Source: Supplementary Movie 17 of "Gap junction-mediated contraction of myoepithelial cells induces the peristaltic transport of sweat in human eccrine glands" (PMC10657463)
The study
The authors isolate the coiled part of eccrine glands from fresh human postoperative skin, stain it alive, and film it by 3D confocal microscopy while adding drugs that act on nerve signalling, actin or gap junctions.

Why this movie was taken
It is one of two tests of inhibitors that act on the gap junction protein connexin 43. From the order in the text, this gland was pretreated with Gap27 (50 µM, 30 min before stimulation) and Movie 16 with 2-APB; the caption does not name the drug. Pilocarpine (10 mM), a cholinergic agonist that mimics the nerve signal for sweating, is added, at 10:00 according to the matching graph. Nuclei are stained with Hoechst 33342; cell types are not labelled. Left: original image. Right: the starting frame in green overlaid with the current frame in magenta; overlap is white, so coloured fringes mark a mismatch. The clock (min:s) runs from 00:00 to 30:00, about 40 s per frame. No scale bar.

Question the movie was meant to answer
With the inhibitor present, do the nuclei change position over the recording, in particular after pilocarpine, and if so when, where and how much?

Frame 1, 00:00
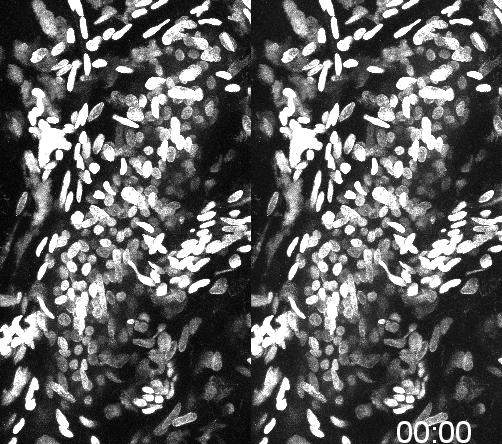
The living coil of an eccrine sweat gland is at rest here, before pilocarpine, presumably with its connexin 43 channels already inhibited. Its secretory tubule has an inner epithelium of clear and dark cells that make sweat, wrapped by elongated contractile myoepithelial cells on a basement membrane. From other work, acetylcholine from sympathetic nerves acts on muscarinic receptors and raises calcium, which drives fluid secretion and makes the myoepithelium contract. Connexin 43 gap junctions could pass calcium-mobilising signals between cells and so coordinate that response. Gap27, the likely drug here, is a peptide that mimics part of connexin 43 and blocks its channels, so the experiment asks whether the tissue still moves when the stimulus comes.

Hoechst shows only DNA, so the nuclei serve as position markers for cells whose contraction cannot be seen directly. Crowded round to oval nuclei probably belong to the epithelium of folded tubule loops. Spindle-shaped nuclei in aligned rows are probably myoepithelial cells, or fibroblasts and vessel cells of the surrounding stroma; shape alone cannot decide. The very intense clumps may include condensed nuclei of damaged cells. This frame is its own reference, so the complete overlap sets the baseline and says nothing yet about movement.

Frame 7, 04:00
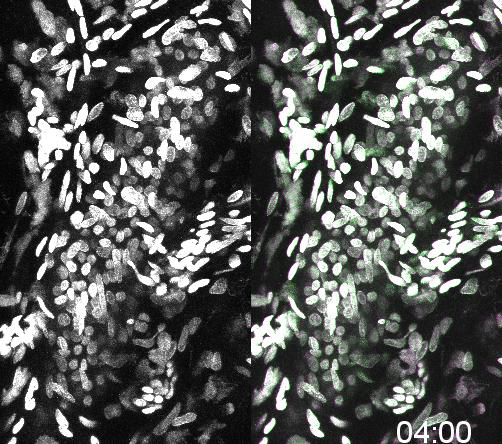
The unstimulated gland does not contract: over these four minutes the nuclei of the crowded tubule loops and of the spindle-cell rows keep their spacing and orientation. Coil, spindle cells and stroma slide sideways together instead. The shift grows until about 02:40 to 03:20, reaches only about 6% of a nuclear width, and has begun to reverse by 04:00. No group of neighbours closes up or shears past another, as sustained myoepithelial shortening should make them do.

Because every tissue moves by the same amount, a drift of the preparation or stage is likelier than cell activity; a few nuclei dim or brighten in place, so a small change in depth probably goes with it. With no pilocarpine yet, the muscarinic pathway is not being driven by the drug, so low contractile tone is expected. This stillness therefore cannot be credited to the connexin inhibitor. It does set a test for a real response after 10:00: nuclei must move relative to one another, and the change must last.

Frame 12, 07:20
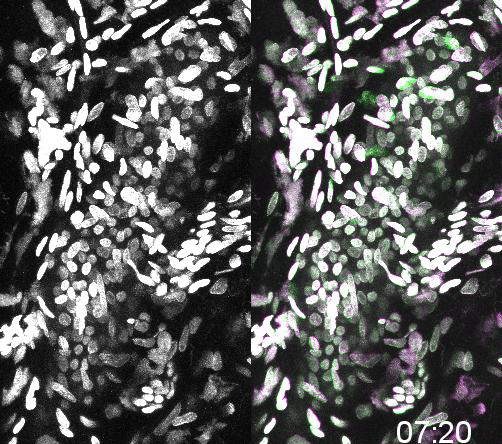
The gland slides back to its starting place by about 06:00 to 06:40, still without changing length, and then something disturbs the whole coil within a single 40 s step, before the stated pilocarpine time. At 07:20 nuclei of the upper coil and of the lower tubule have begun to shift in different directions, by only about 5% of a nuclear width. The fringes are easiest to see in the upper coil, where some probable epithelial nuclei change outline. Their neighbours are no longer moving as one block, unlike in the earlier drift, but no clear shortening has developed yet.

At the same moment faint nuclei in the surrounding tissue and lower tubules brighten in place, reversing the slow dimming of the first minutes, which was probably bleaching. Tilt or settling in depth, the start of a small contraction, and a disturbance of the bath all remain possible. The cause is unlikely to be muscarinic drive from pilocarpine, if the graph's timing is right. The next frames must show whether the cells return.

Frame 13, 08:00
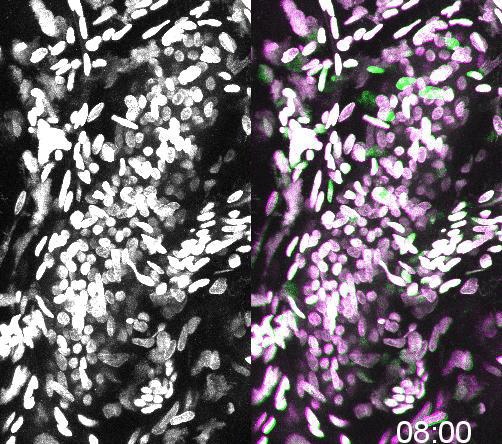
The gland now draws slightly together as well as changing depth. Within one 40 s step the lower tubule moves toward the middle of the coil and part of the upper coil moves to meet it, shortening the field by about 0.3% along the coil's long axis and hardly at all across it. The cells in between are carried smoothly, so this is not a block drift. The movement is tiny, about a tenth of a nuclear width between the ends of the coil, and leaves each small group of neighbours looking unchanged.

Nuclei of every kind brighten at once, in the epithelium, the stroma and the spindle cells that are not already saturated. Scattered nuclei in the upper coil, along with the thin spindle nucleus near the dense clump, fade, as if they left the sampled depth. A brightness change alone would not bring cells together, and uniform swelling or shrinkage would not act along one axis.

Weak myoepithelial shortening could do this; so could tissue being pulled as the bath was disturbed. By the stated timing pilocarpine is still absent. The sudden onset would suit addition of a solution, but nothing visible shows one.

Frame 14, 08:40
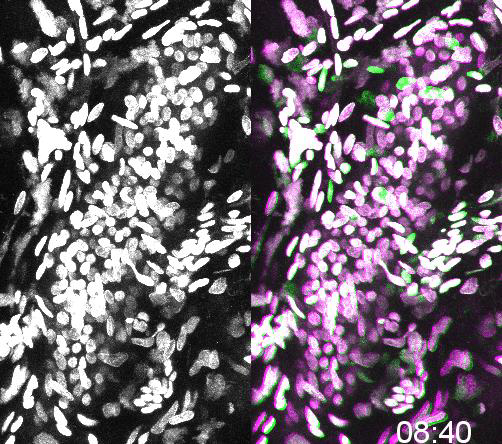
The coil goes on drawing together, more slowly than in the previous step. Over this 40 s the lower tubule moves further toward the middle of the coil, taking the shortening along the long axis to about 0.4 to 0.5%. Small groups such as the compact nuclear cluster, the paired round nuclei and the aligned spindle cells keep their own arrangement, because the change is spread smoothly over the whole coil and its surroundings.

A change in sampled depth accompanies it. In the lower tubule, faint nuclei between the loops become clearer, and where two spindle-shaped nuclei crossed at the tubule's edge, one has largely faded while its partner stays put. The upper-coil nuclei lost earlier have not yet returned, which argues against a brief twitch followed by relaxation. Brightening also continues in epithelium and stroma alike, which depth alone would not readily explain; dye binding, detection or light scattering could contribute.

Whether myoepithelium or the preparation supplies the force is not visible. With pilocarpine absent by the stated timing, the shortening says nothing yet about connexin 43 inhibition, and the baseline has not steadied.

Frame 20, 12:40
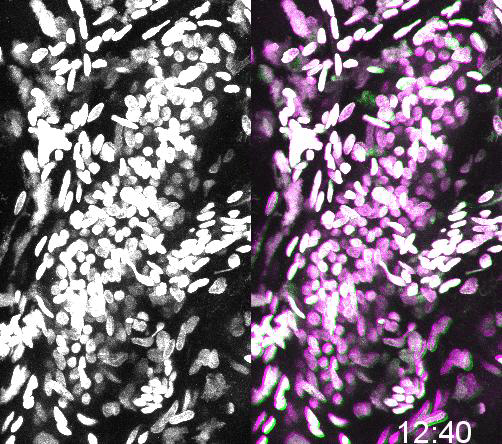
The gland keeps the small shortening it gained earlier but adds no more in the first 2 min 40 s after the stated pilocarpine time. The coil went on drawing together until about 10:00, reaching about 0.5 to 0.65% along its long axis, then stopped; it has hardly relaxed by 12:40. What does recover is the other part of the movement. The sideways offset shared by the whole tissue starts to reverse, and upper-coil nuclei, spindle-shaped nuclei and the faded partner of the crossed pair brighten again at nearly their original sites.

The cells therefore show two processes: a reversible shift in position and depth, probably mechanical, and a persistent drawing together. The second could be held myoepithelial tone or a lasting change in how the tissue is seated. Brightness in both epithelium and stroma peaks near 11:20, about half above its level at 06:40, and then slowly falls.

In isolated eccrine tubules, cholinergic agonists usually contract the myoepithelium quickly. No new contraction follows 10:00, which fits blocked connexin 43 signalling, but slow drug penetration or an unresponsive gland would look the same. If the drug really arrived earlier than the graph suggests, the shortening itself could be a weak response.

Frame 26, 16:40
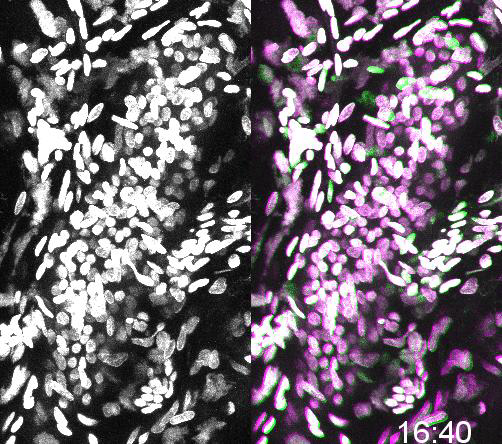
For more than five minutes after the stated pilocarpine time, the gland adds no further shortening. The slight drawing together from before 10:00 simply persists, while the whole tissue slides slowly back sideways until about 15:20. Then, from about 16:00 to 16:40, the sideways drift reverses and the sampled depth shifts again.

At 16:40 several upper-coil nuclei dim, the thin spindle nucleus near the dense clump weakens, and one partner of the crossed pair fades while the other stays put. The crossed pair did the same at 08:40, so the tissue probably revisits a similar tilt or height. The two events differ in an important way: this time epithelium, spindle rows and stroma move almost as one block, by only about 2% of a nuclear width so far, and the coil does not shorten. Nuclei also dim slightly instead of brightening.

Myoepithelial contraction should move neighbours relative to one another, so a disturbance of the stage, focus or preparation is the likelier cause here. The long interval without new shortening makes slow drug penetration a weaker explanation and fits connexin 43 blockade, though an unresponsive gland remains possible.

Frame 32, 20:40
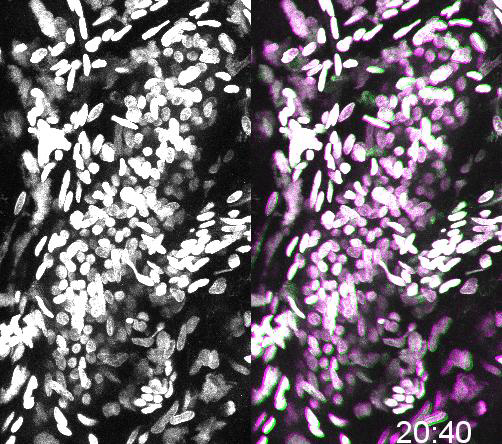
The gland completes another sideways excursion and shows no new contraction more than ten minutes after the stated pilocarpine time. The shared shift grows until about 18:40, by roughly 7% of a nuclear width since 15:20, and is partly undone by 20:40. The thin spindle nucleus near the dense clump and the faded partner of the crossed pair re-emerge from about 18:00 and are clear by 20:40, while dimmed upper-coil nuclei brighten again. Throughout, the coil keeps the length it had at 12:40.

The tissue has now slid sideways and back three times: in the first minutes, around 10:00 and around 18:40. Because coil and stroma move together, this favours a recurring stage or focus disturbance over weak myoepithelial contraction and relaxation.

Sustained contraction should instead hold cells displaced relative to one another. The gland does show one such change, the shortening of about half a percent, but it began before the stated drug time and has not grown since. Cells in the lower tubule and nearby stroma stay brighter than at the start, though brightness is slowly falling. The absence of further shortening remains consistent with connexin 43 blockade, but does not prove it.

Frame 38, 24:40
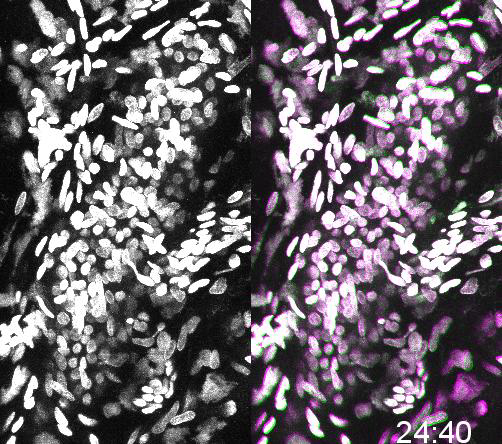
The gland stays mechanically quiet through 24:40, almost 15 minutes after the stated pilocarpine time, with no delayed contraction. The crossed spindle pair, the compact cluster and the spindle-cell rows keep their arrangement while the whole tissue, coil and stroma alike, slides slowly back by about 6% of a nuclear width. The slight shortening along the coil, little more than half a percent, neither grows nor relaxes. Stromal and lower-tubule nuclei remain brighter than at the start, although both are fading gradually.

This quiet stretch makes a merely slow response less likely and remains consistent with connexin 43 blockade limiting coordinated myoepithelial shortening. The held shortening could be weak tone or passive reseating of the tissue, which nuclei alone cannot tell apart. Nor does the quiet show that the cholinergic signal failed altogether: clear cells could still raise calcium and secrete with little nuclear movement, and individual myoepithelial cells might tense too weakly to deform the tubule further. Without proof that these cells can still contract, an unresponsive gland remains possible.

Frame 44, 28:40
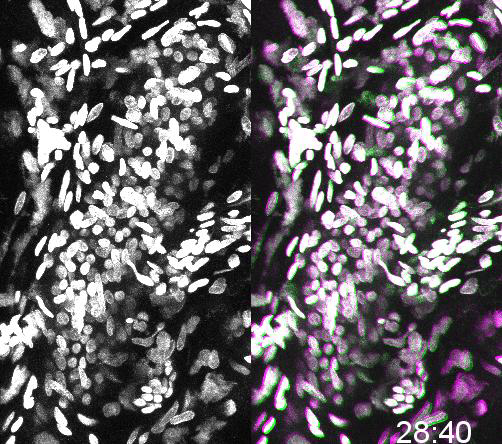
The gland makes another brief sideways and depth excursion and begins to return, with no new contraction almost 19 minutes after the stated pilocarpine time. From about 25:20, upper-coil nuclei dim, the thin spindle nucleus near the dense clump fades, and the crossed pair loses one partner, as at 16:40. The missing nuclei are weakest at about 26:40 to 27:20 and largely back at nearly their original sites by 28:40. The shared shift grows to about 28:00 by some 8% of a nuclear width. Coil, spindle rows and stroma move almost as one block, with no neighbours drawing together in this event and the earlier slight shortening unchanged.

The later onsets, near 07:20, 16:00 and 25:20, are about nine minutes apart, and a smaller shift of the same direction occurred in the first minutes. Two began before the stated pilocarpine time. This regularity and the block-like motion point to a recurring focus, stage or temperature disturbance; a slow myoepithelial rhythm is unlikely to carry the stroma along equally. The lack of new displacement between cells still fits connexin 43 blockade, without showing that this gland could otherwise have contracted.

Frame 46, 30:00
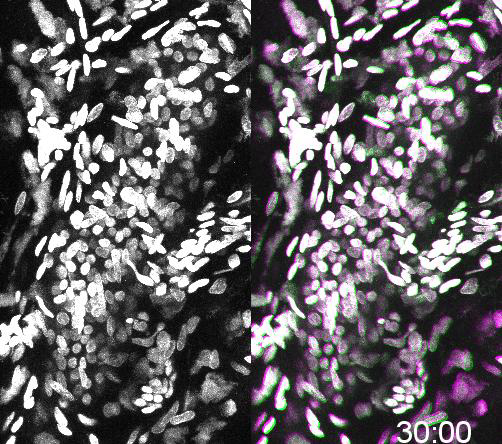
The gland ends the recording without new contraction 20 minutes after the stated pilocarpine time, but slightly shorter than it began. From 28:40 to 30:00 the whole tissue is still sliding slowly back sideways, while the crossed spindle pair, compact cluster and spindle-cell rows hold their arrangement. The thin spindle nucleus near the dense clump stays visible.

A typical nucleus finishes about 0.15 nuclear widths from where it began. Part is a shared sideways offset; the rest is the drawing together of the upper coil and lower tubule, about a quarter of a nuclear width between their ends, or roughly 0.5 to 0.65% of the length. Both that displacement and some extra brightness remain in the lower tubule and nearby stroma.

Over 30 minutes, then, the reversible shifts look mechanical, while the small shortening arose before the stated stimulus and lasted. If the myoepithelium normally needs connexin 43 to spread its calcium signal, blockade would explain why the response is this small or absent. An unresponsive gland, poor drug access, off-target inhibition or an earlier drug arrival remains possible, so an untreated gland stimulated in the same way is the key comparison.

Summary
The secretory coil makes sweat in its epithelium, while surrounding myoepithelial cells, which run lengthwise along the tubule (PMC5479532), can tense and deform it. From other work, muscarinic stimulation raises calcium and drives both responses; connexin 43 channels could spread that signal between cells. Here connexin 43 was presumably inhibited, and Hoechst-stained nuclei served as position markers.

Apart from a small shared sideways drift and return, the gland was still until 06:40. From 07:20 to about 10:00 it shortened by about 0.5 to 0.65% along its long axis and hardly at all across it, as the lower tubule and upper coil moved toward each other. This lasted to 30:00. In the same minutes nuclei of epithelium and stroma brightened by about half, and scattered nuclei faded, probably by leaving the sampled depth; most faded nuclei returned by 12:40. No further shortening followed the stated pilocarpine time of 10:00. Two later excursions, from about 16:00 and 25:20, moved coil and stroma almost as one block and largely reversed in depth. Whether the cells raised calcium or secreted was not visible.

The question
The nuclei changed position slightly. At 30:00 a typical nucleus lay about 0.15 nuclear widths from its start, and few exceeded a quarter. The change has two parts: recurring sideways shifts of the whole tissue, greatest near 03:00, 10:00, 18:40 and 28:00, and one lasting convergence between 07:20 and 10:00. That convergence began before the stated pilocarpine time, and nothing new followed 10:00 (see 12:40, 24:40 and 30:00).

In the study's control gland (Supplementary Movie 6), nuclei ended typically about 0.6 and often a full nuclear width from their starting places, with about 3.5% shortening along one axis. The response here is therefore absent or several-fold smaller, which fits connexin 43 inhibition. One gland per condition and no proof of viability prevent a firm conclusion, and depth movement could be missed. If pilocarpine actually arrived near 07:20, the small shortening could be a residual response.

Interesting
1. The small lasting shortening and the brightening began together. The 2-APB gland (Supplementary Movie 16) also shortened, by about 1.2%, from about 10:30 to 11:00 and then brightened, whereas the atropine gland (Supplementary Movie 7) drifted without such brightening. Both changes may accompany drug addition or a weak contraction (moderate confidence that the shortening is real, low confidence in its cause). A logged addition time, a vehicle-only addition and a myoepithelial actin marker would separate these.

2. The shared sideways shifts recurred roughly every nine minutes. The atropine gland also slid sideways and back, over about twelve minutes, so a stage, focus or temperature cycle is likelier than a myoepithelial rhythm. Beads fixed to the dish and embedded in the tissue would test this.

3. Nuclei of all kinds brightened between 07:20 and 11:20 and then dimmed, but stroma beside the lower tubule kept more of its gain than the upper coil. Depth, detection, tissue entering the field, or Hoechst uptake and export could contribute; the dye is a known substrate of the ABCG2 pump (PMC5381900). Full z-stacks, a second nuclear marker and an efflux inhibitor could test this.

4. The epithelium may still have responded to pilocarpine, if connexin 43 is needed for coordinated contraction but not secretion. This movie gives no direct evidence (speculative). Calcium imaging and lumen measurement with Gap27 or scrambled peptide would test it; washout or direct depolarisation would check contractility.

